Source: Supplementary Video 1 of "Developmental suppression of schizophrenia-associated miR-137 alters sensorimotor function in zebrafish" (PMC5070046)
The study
The authors raise or lower the microRNA miR-137 in developing zebrafish, using injected morpholinos, synthetic miRNA and transgenes, and test behaviour and neuroanatomy.

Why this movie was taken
It belongs to the touch-response assay. By file order and supplement legend, it shows 3-days-post-fertilization larvae injected at the one- to four-cell stage with 8 ng of control morpholino (MO-Control), not the miR-137 morpholino. In this assay, fish are watched under a binocular microscope and given a light mechanical stimulus on the trunk or tail; a swimming response is scored. The view is a single greyscale panel with no fluorescent marker; two larvae are present at the start. No label, clock or scale bar is visible in the frames supplied, and frame interval and scale are not stated. Identification is not certain: Video 3 of the set, a light-flash assay, also shows two larvae side by side (MO-Control left, miR-137 morpholino right).

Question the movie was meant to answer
How do control-injected larvae behave on their own and when touched?

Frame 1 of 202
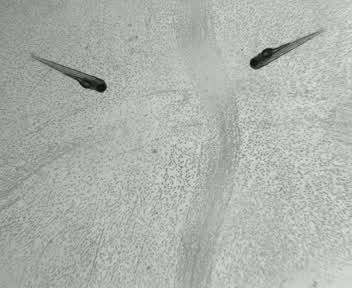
These are two zebrafish larvae, probably 3 days old and carrying a control morpholino, which should leave miR-137 intact, so they would show how injection alone affects behaviour. The circuit under test is the touch escape. From other work, Rohon-Beard neurons, and increasingly dorsal root ganglion cells at this age, send endings into trunk and tail skin. A light touch fires them, and they excite spinal interneurons and, through ascending pathways, hindbrain reticulospinal neurons such as the Mauthner cell. Motor neurons then contract the muscle on one side, bending the body away within milliseconds, and spinal rhythm circuits alternate left and right contractions into swimming. A failed response could therefore arise in sensation, central relay, motor output or muscle.

Here both larvae are at rest in posture: each trunk is straight from head to tail tip, with no bend of a turn or swim stroke, although one frame cannot prove stillness. The dense head and eyes and the yolk bulging from one flank's edge show that both lie at least partly on their sides, common before the swim bladder inflates. Neither is visibly curved or stunted, so gross body form should not prevent swimming. No probe is in view, so this is a pre-stimulus baseline.

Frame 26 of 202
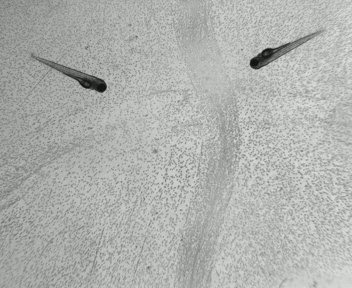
Both larvae stay at rest through this stretch: neither changes position, heading or body curvature between frames 1 and 26, so no twitch or swim stroke is recorded. Their spinal swimming circuits are evidently not producing any sustained output, and with no probe in view nothing has yet driven the touch pathway. Even the loose particles in the water do not move at all. Such complete stillness fits resting fish in calm water, but it would also result if one image were being repeated, so how long the fish have really been watched at rest is unknown.

From other work, zebrafish show little sustained spontaneous swimming until about 4 days [PMC4849578], so quiescence here is expected rather than a deficit. It also cannot separate a healthy, idle circuit from one that fails to respond; only a touch can do that.

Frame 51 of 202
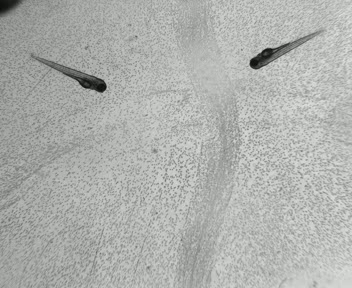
Both larvae remain quiescent, keeping the same position, heading and straight trunk through frame 51, so their swimming circuits still show no sustained output. What changes is their surroundings: a dark, blunt object has entered the field by frame 51, roughly half a body length beyond the tail tip of one larva. It is probably the probe, which favours the touch assay over the light-flash assay.

That larva does not bend or move off as the object appears. Its skin has not been contacted, so its Rohon-Beard and dorsal root ganglion endings should not yet be driven by touch. From other work, lateral-line hair cells detect water movement at this age, while visual escape from approaching objects is only beginning to mature. Any such cues here are apparently too weak to trigger escape, or the object arrived too recently for a response to show. If the larva later swims only on contact, cutaneous touch would be the likelier trigger.

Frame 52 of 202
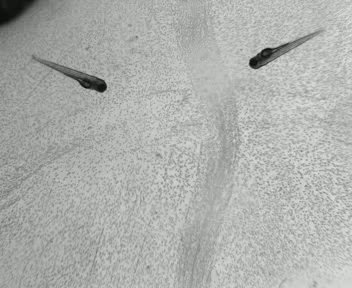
Neither larva has launched an escape, although the probable probe has pushed further into the field toward the nearer fish's tail between these consecutive frames. That larva keeps its straight trunk and heading; the tiny offset at its tail tip is shared by a scratch and a speck on the dish beside it, so it is an optical shift, probably from the water surface tilting as the probe meets it, and not a contraction. The other larva is equally still. The object's advance within one frame supports reading it as a moving probe.

A clear gap to the tail remains, so skin sensory endings should still be undriven by touch. The approach does set water moving: a loose particle that had been still now shifts. Shading also spreads toward the tail, so lateral-line hair cells or light-sensitive cells may receive weak input, but no motor output is visible. In other work, zebrafish touch escapes begin within milliseconds, whereas responses to dimming are usually slower, so a single interval of unknown length cannot exclude a delayed response to shadow or flow.

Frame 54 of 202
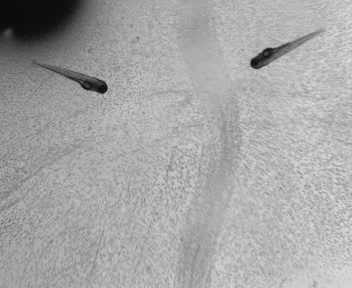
Neither larva has yet produced an escape, even though the probe advances sharply toward the nearer fish's tail. That larva's tail end appears slightly farther from the probe and straighter, but a scratch and a speck on the dish beside the tail shift the same way by nearly as much, and the head shifts no more than the dish texture next to it. The movement is therefore mostly refraction at a water surface pushed down by the probe, and no muscle contraction needs to be invoked. Its head and trunk keep their heading, with no strong one-sided bend of a touch escape.

A gap remains between the probe's out-of-focus edge and the tail, so direct touch of the skin endings is not shown. A loose particle is now carried along, so water flow is real and could excite tail lateral-line hair cells, and shade is deepening, but neither has recruited swimming. The more distant larva remains quiescent.

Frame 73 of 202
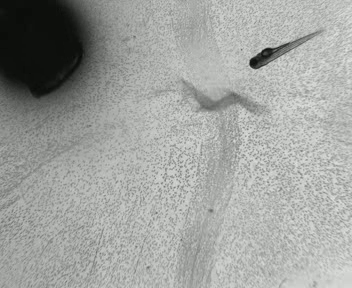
The probed larva now escapes, so its sensory-to-motor pathway works. It stays in place while the probe covers part of its tail, then by frame 73 it has left, and a wavy, smeared body lies ahead, its leading end about two body lengths beyond the former head position. This is almost certainly the same fish, swimming too fast for the exposure. The successive bends in the smear fit alternating left and right contractions driven by spinal rhythm circuits, although the initial bend is not resolved.

The escape does not follow the first overlap. The probe's rim is sharp, near the fish's focal plane, by frame 67, and slides slowly from covering about a fifth of the body to nearly half by frame 72 while the head holds its place. Overlap does not prove contact, since the probe may first have been above the tail, so skin touch during this slide is the likeliest trigger, with local flow a possible contributor. Earlier apparent swings of the tail toward the probe are matched by marks on the dish and are largely refraction. The other larva stays at rest, which argues against a dish-wide disturbance as the trigger.

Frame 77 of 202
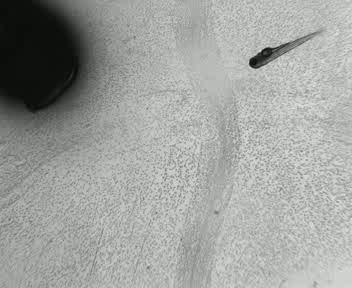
The touched larva keeps swimming after its initial escape and leaves the field, so its spinal rhythm circuits are driving sustained propulsion rather than a single flinch. The wavy smear is gone from the centre by frame 75. Only a faint curved streak remains at the far edge, about one resting body length further along its path, and by frame 76 that too is gone. Hindbrain and spinal drive to the trunk muscle therefore appears to outlast the stimulus, since the probe is now far behind. The bout's end, total distance and beat rate cannot be seen.

The other larva stays straight and still although the swimmer passes within about half a body length of its head. Its lateral line probably receives some wake, evidently too little to recruit swimming.

Frame 74 repeats the image of frame 73, and about every third image in this stretch is a repeat, so the fish crossed the field in very few separate images.

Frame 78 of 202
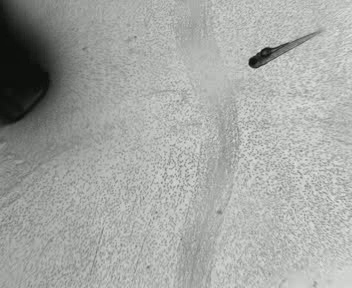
The remaining larva stays quiescent as the probe draws back toward the edge of the field, so the moving stimulus does not recruit its escape or swimming circuits. Its trunk remains straight and its heading unchanged. A very small offset of the whole body, without any bend, is matched by the dish texture around it, so it comes from refraction at the disturbed water surface and the fish itself has not moved. A loose particle does drift a little against the dish, so some water is moving. The larva's lateral-line hair cells may sense this flow, but any such input stays below the threshold for visible motor output.

The touched larva has not come back into view, so whether its spinal circuits are still driving swimming or its bout has ended cannot be judged. The contrast between the two fish still favours local stimulation of the first, but the second has not been touched, so its stillness says nothing about its own touch sensitivity.

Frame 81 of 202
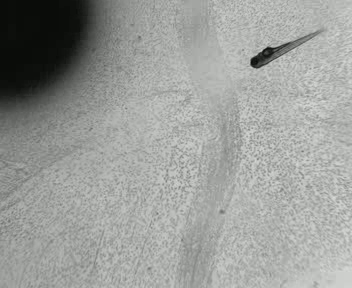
The remaining larva stays quiescent, with no visible recruitment of its swimming or escape circuits as the probe loses its sharp rim and becomes a broad, blurred mass. The probe is probably being lifted out of the fish's focal plane, so its larger outline need not mean that it is coming closer.

The larva's trunk stays straight and its heading is unchanged. It appears to shift very slightly away from the probe, but the dish texture around it shifts the same way by as much or slightly more, so the lifting probe is deforming the water surface and the fish is holding its place. A loose particle moves further than the dish, so water is also flowing. Lateral-line hair cells may sense this flow, and the eyes may sense some dimming, but neither input drives visible movement. Responses to dimming can be slow, so a delayed one remains possible.

The escaped larva has not reappeared, so its bout's end stays unknown, and the remaining fish's touch sensitivity is still untested.

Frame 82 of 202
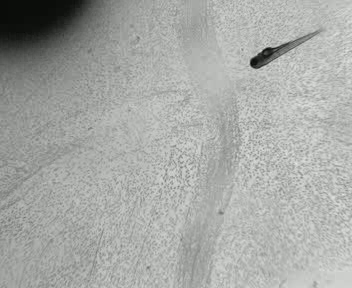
The remaining larva stays quiescent as the probe withdraws abruptly, so neither the probe's departure nor any flow it causes recruits visible swimming. Most of the dark mass leaves the field in this single interval and the shaded water brightens, yet the larva keeps a straight trunk and the same heading. The marginal offset of its body is again shared by the dish texture beside it, as the water surface relaxes, so the fish shows no movement of its own, active or passive.

The shading changed mainly well away from this fish, so its eyes probably received little change in light. Its lack of response is therefore a weak test of vision, and without contact it is no test of touch. The escaped larva has not returned, which fits an escape that carried it well clear, although where and when its bout ended remain unknown.

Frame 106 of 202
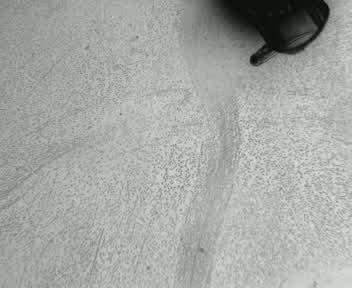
The remaining larva's touch pathway is now being tested, but it has not yet launched an escape. It stays quiescent after the probe leaves the field, keeping exactly its earlier place and heading up to frame 98. The probe then returns from its ventral, yolk-bearing side, first seen at frame 99, and covers most of its trunk and tail by frame 106. The exposed head keeps its heading; its slight shift is matched by nearby dish texture, so the body has made no turn. Faint lines inside the probe's lighter tip align with the resting trunk and may be the still-straight tail, seen through it.

The sharp rim puts the tip near the fish's focal plane, so Rohon-Beard and dorsal root ganglion endings may soon be touched or already are, but overlap does not prove contact. This stillness is therefore not a failed response.

While the probe was away, a loose particle drifted about half a body length as the larva held its place, so the fish is probably resting on the dish floor, or in slower water.

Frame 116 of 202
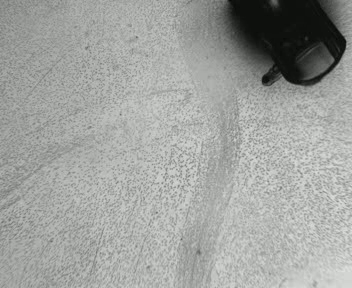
The remaining larva is now being displaced by the probe, yet it still shows no escape. Its head holds its place through frame 111 while the probe slides on over the trunk, then by frame 115 it shifts sideways, toward its back and away from the probe's side of entry, by almost a third of a body length with little change of heading. Dish marks beside it do not make this shift, so it is real. Movement that follows the probe, starts late and slows as the probe slows fits passive pushing better than a rapid one-sided contraction. The head briefly blurs and then sharpens, so the body may also have been tilted or pressed out of focus.

This makes contact with the trunk likelier than mere overlap did, although displaced water could also carry the fish. Rohon-Beard and dorsal root ganglion endings are therefore probably being stimulated, but any signal has not yet recruited visible swimming. A slow push may excite these endings less than an abrupt tap, or the probe may be restraining the body. With the trunk mostly hidden, small contractions cannot be excluded, so this is not yet a failed response.

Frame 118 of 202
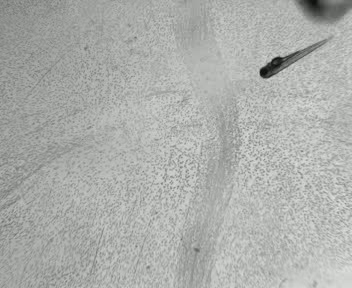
The remaining larva comes out from under the retreating probe with its trunk straight and no escape, so the probable push has not recruited visible swimming so far. Its head, yolk and much of its trunk reappear by frame 117, and its whole length is clear by frame 118, showing neither a one-sided escape bend nor the alternating waves of swimming. The body shifts back slightly the way the probe withdraws, mainly in the last interval, and loses the few degrees of tilt seen beside the probe. It is left about a sixth of a body length from its old resting place, with almost the same heading. Such rigid movement fits a fish pushed and then drawn by water behind the probe better than muscle contraction; refraction near the probe may account for some of the tilt.

Restraint becomes a weaker explanation for the stillness, since the freed body does not swim at once, although two intervals of unknown length leave room for a delayed response. The skin endings may have been too weakly driven by a slow push, or the signal may have stayed below escape threshold in the spinal cord or hindbrain. Actual skin contact is still unproven, so a touch deficit cannot be inferred.

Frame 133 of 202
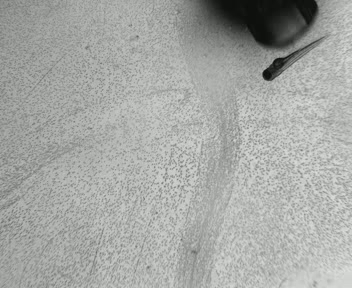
The remaining larva stays quiescent after the probe leaves, then is displaced slightly as the probe returns, with no escape yet. It holds a straight trunk with almost no change through frames 121 to 128, so a short-delay escape to the earlier probable push now looks unlikely, leaving weak stimulation or a subthreshold central response. Several of these images are repeats, however, so the real waiting time is uncertain.

The probe has come back in fast on the yolk side by frame 132, to about a head's width from the yolk, with a gap still visible; frame 133 repeats that image, so no pause of the probe is shown. The larva's head shifts slightly away from the probe, its body turns a few degrees, looks a little shorter, and its tail curves gently. Nearby dish marks shift the opposite way to the head, so refraction alone does not explain the head's movement; displaced water probably pushes and tilts the fish, though a weak tail contraction could contribute. The curve is far shallower than an escape bend.

Skin endings on the trunk are therefore not shown to be touched this time, while lateral-line hair cells probably receive stronger flow.

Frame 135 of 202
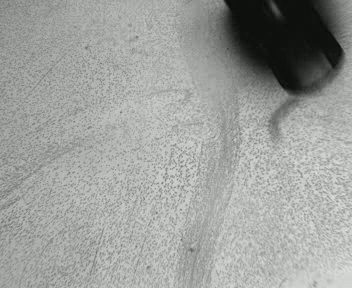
The remaining larva now responds, so its sensory-to-motor pathway can probably also drive a strong movement. The straight, sharp body of frame 133 has become a pale, curved smear extending beyond the probe's tip, on the far side from the approach. The fish is moving too fast for the exposure, and the curve is far stronger than the shallow bend seen before. The slow push earlier moved this larva rigidly and left its outline sharp, so active muscle contraction fits better than passive displacement. The smear mixes posture with path, however, so the first bend and any alternating strokes are not resolved.

The probe advanced rapidly over the place where the trunk and yolk lay, its edge reaching the head, making contact with the skin likely, though strong flow onto lateral-line hair cells could contribute. Trunk skin endings, and perhaps the trigeminal endings that serve the head, probably fired more synchronously than during the slow push, exciting hindbrain and spinal escape neurons. The earlier silence therefore reflects weak or subthreshold input better than a lasting deficit. Whether sustained swimming follows is not yet shown.

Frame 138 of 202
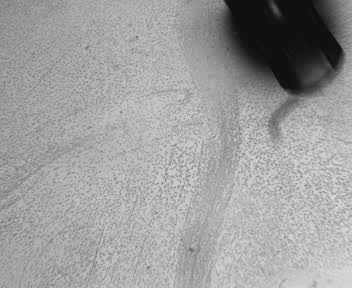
No new phase of the escape can be read here: the larva's pale, curved body beside the probe tip keeps the same shape, position and blur through frame 138. A larva swimming fast enough to smear should change posture or place almost at once, since in other work escape bends form and reverse within milliseconds. The probe, which had been advancing rapidly, also stops completely, and loose particles hold their places. The likeliest reading is one repeated image, as at frames 73 and 74, so these intervals probably say nothing about how long the muscle contraction lasts.

The alternative is that the larva is truly held in a bend, perhaps pinned or tilted out of focus by the probe. That would make frame 135's inference of fast active swimming less certain, because its pallor could come from defocus. The next real change should distinguish the two: departure or alternating bends would show that the spinal circuits are driving swimming.

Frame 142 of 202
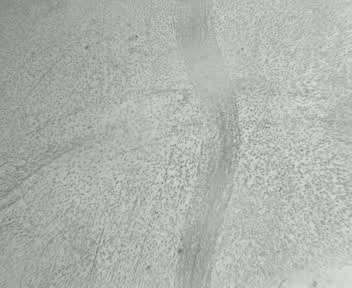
The second larva has also left the field, so its response most likely continued into propulsive swimming, beyond a single bend. Its pale, curved body is gone by frame 139, when the probe has drawn back as a blurred mass. The fish could still have been hidden beneath that mass, but by frame 142 the probe has left too and neither larva is in view. A pinned or merely tilted fish should have reappeared once the probe lifted, so departure favours frame 135's reading of active escape over the held-bend alternative. Spinal rhythm circuits probably drove alternating trunk contractions, though no swim strokes, path or bout end are resolved. Being carried off by the probe or its flow is less likely but not excluded.

The large jump after a frozen image, with a loose particle also displaced, suggests that unrecorded time was skipped, so speed and latency cannot be judged. Both larvae have now left after close stimulation, consistent with working touch-escape pathways in control-injected fish.

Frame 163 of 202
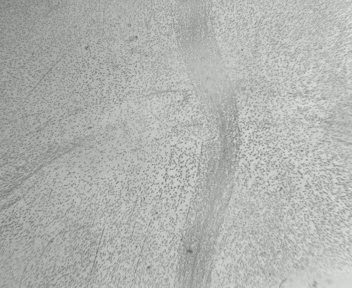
Neither larva returns between frames 142 and 163, so both responses ended outside the field, and the movie says nothing here about whether the fish are still swimming or have gone quiet. From other work, touch-evoked bouts at this age are usually brief and followed by rest, so the fish are probably lying still elsewhere in the dish, but that is a guess.

The continued absence after the probe has gone makes it unlikely that the second larva was merely hidden or pinned. Scratches on the dish keep their places over this interval, while one loose particle creeps a short way, so only weak water movement remains. Flow this gentle would be unlikely to sweep a larva out of view, although the probe's own earlier surge was stronger and passive carriage of the second fish remains possible. Active escape is still the better reading for it.

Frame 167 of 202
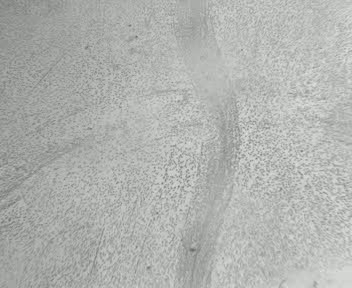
Neither larva re-enters between frames 163 and 167, so the movie gives no new information on whether their swimming circuits are active or quiet. The field remains empty of fish, and the softened dish texture is a compression effect, not a sign of a passing swimmer.

Dish marks hold their places while the same loose particle creeps only a tiny distance, so residual water movement is weak and slow. A larva swimming hard just outside the view might be expected to stir the particle more, which fits the fish resting or being farther away, but this is weak evidence over four intervals of unknown length. The absence of fish here is not a behavioural measurement. The case for working touch escape in these control-injected larvae still rests on the two earlier departures, the first clearer than the second.

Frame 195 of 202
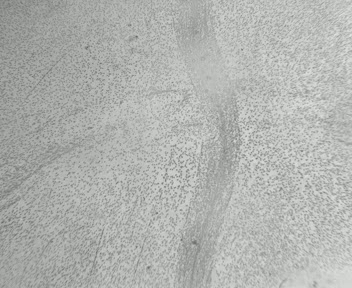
Neither larva re-enters between frames 167 and 195, so neither fish's swimming circuits can be read directly, and the movie is nearing its end without showing how either bout finished. No body, streak or shadow crosses the field, so no swim path, by a returning escape or a spontaneous bout, is seen to lead back here. This fits larvae of this age, which in other work usually rest after a touch-evoked bout, but fish swimming elsewhere in the dish would look the same.

One loose particle creeps slowly in a single direction while the dish marks stay fixed, and it shows no sudden jump. Residual flow therefore looks weak, with no sign of a strong swimming wake nearby, though one particle is a poor sensor of distant movement. The empty field is not a failed response: for these probable control larvae, the evidence remains the two departures after close stimulation, with the second still less secure as active swimming.

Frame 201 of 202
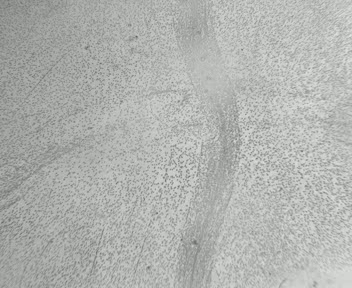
Neither larva returns by frame 201, so with one frame left the movie says nothing about how either swimming bout ended. No body, streak or shadow crosses the field, and the brief softening of the dish texture at frame 196 is compression, not a wake.

On the question asked, these probable control larvae were quiet on their own, for a time that repeated images may exaggerate, and left the field after close stimulation. The first larva's wavy smear shows propulsive swimming, so its skin sensory input, hindbrain or spinal relay, motor neurons and muscle probably all work. The second stayed still through a slow, probable push and left only after a faster approach. Stimulus strength or abruptness may matter, but the first larva escaped while the probe was advancing slowly, so speed is not the whole explanation. Skin contact was never resolved, and passive carriage of the second fish is not fully excluded. Two fish, uncertain timing and no miR-137 morpholino comparison mean that this movie alone cannot show what miR-137 does in the circuit.

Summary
In zebrafish larvae, touch excites sensory endings in the skin. These drive spinal and hindbrain escape neurons, and motor neurons then contract the trunk muscle, first as a bend and then as alternating swim strokes; this circuit is known from other work. Times are frame numbers, because the frame interval is unknown and many images are repeats.

Both larvae rested with straight trunks until a probe appeared at frame 49. Small tail shifts as it approached (frames 52 to 61) were shared by marks on the dish, so they were mostly refraction. The probe's rim slid slowly over the first larva's tail, covering nearly half its body by frame 72; that fish had escaped by frame 73, its wavy smear fits alternating left and right contractions, and it had left view by frame 76. The second larva stayed still. The probe, arriving from its yolk side, covered its trunk by frame 106 and probably pushed it sideways by almost a third of a body length by frame 115, yet it came out straight at frame 118, with nearly its old heading, and was still quiet at frame 128. After a faster approach it became a pale, strongly curved smear by frame 135 and was absent from frame 139, probably by active escape. Neither fish returned, so the ends of their bouts are unknown.

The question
The movie answers the question partly. On their own, these probable control larvae were quiet. The opening frames show no change even in loose particles, so they may repeat an image; the second larva's unchanged place between frames 82 and 98, while a particle drifted, is firmer evidence of rest. After close stimulation both left the field. Frame 73 shows this best, as propulsive swimming; frames 135 to 142 support a second escape less securely, because passive carriage is not excluded. The second larva's stillness in frames 106 to 128 shows that a response did not follow every probe encounter. Skin contact was never resolved, and repeated images and probably skipped time prevent measuring latency. The probe makes this a touch assay; the light-flash movie of the set shows fish in round wells. The control identity still comes from the supplement. In the companion movie of miR-137-morpholino fish, described as 28 hours old, a larva covered several times by the probe is turned and displaced but stays sharp and in view. One control encounter here looks much the same, so repeated trials are needed, and nothing here tests miR-137.

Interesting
First, the second larva ignored a slow, probable push (frames 106 to 118) but responded to a faster approach (frames 132 to 135). Its escape circuit may need abrupt, synchronous sensory firing. Confidence is low: the first larva escaped while the probe advanced about as slowly as in that push, and contact site and force also differed. Calibrated probes at several speeds, with calcium imaging of Rohon-Beard and Mauthner cells, would test this.

Second, the resting larva did not react when the first swam past within about half a body length of its head (frames 73 to 77). Wake input to its lateral line may have been below threshold. The stillness is clear; the cause is a guess. Controlled water jets, with and without hair-cell ablation, would test it.

Third, the tail-stimulated fish was caught swimming forward, whereas the fish stimulated over its trunk and yolk showed a strong curve. In younger embryos, more anterior Rohon-Beard neurons evoke larger turns [PMC4904276], so stimulus site may set the size of the first bend. Confidence is low, with one fish each, motion blur, and the first fish's initial bend unseen. High-speed video of matched head, trunk and tail touches, with Mauthner-cell ablation, would test it.

